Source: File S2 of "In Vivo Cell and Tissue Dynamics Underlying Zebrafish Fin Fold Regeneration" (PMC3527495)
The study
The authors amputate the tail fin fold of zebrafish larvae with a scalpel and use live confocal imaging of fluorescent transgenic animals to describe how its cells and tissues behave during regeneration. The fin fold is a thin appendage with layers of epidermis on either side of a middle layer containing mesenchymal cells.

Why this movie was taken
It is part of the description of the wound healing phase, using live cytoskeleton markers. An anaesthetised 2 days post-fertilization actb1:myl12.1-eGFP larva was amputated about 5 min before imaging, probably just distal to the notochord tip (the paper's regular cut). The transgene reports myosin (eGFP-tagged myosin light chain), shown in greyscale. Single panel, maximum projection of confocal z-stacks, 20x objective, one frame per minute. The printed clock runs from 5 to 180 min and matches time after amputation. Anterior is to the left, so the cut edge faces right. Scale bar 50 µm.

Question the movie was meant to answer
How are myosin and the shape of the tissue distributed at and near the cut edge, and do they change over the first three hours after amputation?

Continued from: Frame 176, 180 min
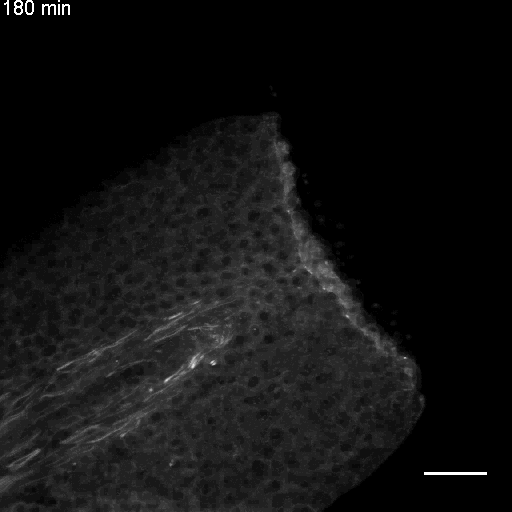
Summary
Amputation makes the fin fold's epidermis gather myosin II along the cut, where linked edge cells probably pull like a purse string. A cable was present by 5 min. From 6 to 11 min it became smooth and single as its ends drew from about 255 to 140 µm apart. The corners swung in while the middle of the margin did not retract. The fin-fold corners, 268 µm apart at 5 min, were about 180 µm apart by 12 min and 160 µm by 35 min; the cable's ends held near 120 µm.

Epidermal cells behind it rounded and separated, some over 150 µm away. They mostly flattened again by 28 min, except beside the cable, where a dark gap persisted. It was largest near 31 min, then shrank as an inner myosin border advanced 15-20 µm (31-50 min), and was gone by about 65 min.

The cable meanwhile became a two-edged band. The corners spread to about 200 µm at 72 min and 255 µm at 180 min. Myosin ended as a wider, lumpy rim with a persistent inner line, beside closed epidermis.

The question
The movie answers this clearly as description: both myosin distribution and tissue shape change. Myosin is concentrated at the cut by 5 min and forms a tight cable at the narrowed margin by 11 min. It also outlines rounded cells behind the margin at 11 min, mainly those near the cable by 28 min. By 72 min it marks a two-edged band on a widening stump. By 180 min the stump has about 95% of its 5 min width and the same gentle concavity as the fresh cut.

Late dimming is mostly bleaching: epidermis, deep fibres and margin fade together, and the margin's enrichment over the epidermis falls by only about a tenth or less after 72 min. The stump therefore widens without a matching loss of margin myosin, so relaxation cannot be read from myosin amount.

Cause is answered only partly. Timing fits contraction by the cable, but tension was not measured or myosin blocked. Projection hides the epidermal layers, and early cable signal is saturated.

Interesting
1. Epidermal cells far from the cut rounded transiently. The front of clefts moved proximally beside the notochord at about 20 µm per minute (9-11 min) and had largely faded there by 15 min. Osmotic swelling fits in part: basal cells swell in hypotonic medium and recover over 15 min (PMC7721437), but within 90 s, earlier than this front. A relayed signal or passing strain could explain the delay. Confidence is high for the rounding and moderate for its travel. Calcium imaging, isotonic medium and myosin inhibition would help separate these.

2. A dark strip opened behind the contracted margin and closed as an inner border advanced. It kept over half the surrounding signal, so one layer probably withdrew while another covered it; an open wound is not shown. In other larval fins the superficial layer contracts as a purse string while basal cells migrate (PMC7721437). A similar dark area beside rounded cells forms behind the cut in this study's alpha-catenin-Citrine movie. Confidence is high for the advance and low for the layers. Periderm- and basal-specific membrane markers with optical sections would test it.

3. The stump regained its width while the epidermis stayed closed and the margin kept its myosin. Perhaps motor activity or cable continuity falls first, or the rejoined layer carries the load. Confidence is high for the spreading and low for the mechanism. Laser-cutting the margin at 15, 70 and 150 min would compare recoil, with a phospho-myosin stain for activity and a membrane reporter to correct for bleaching.

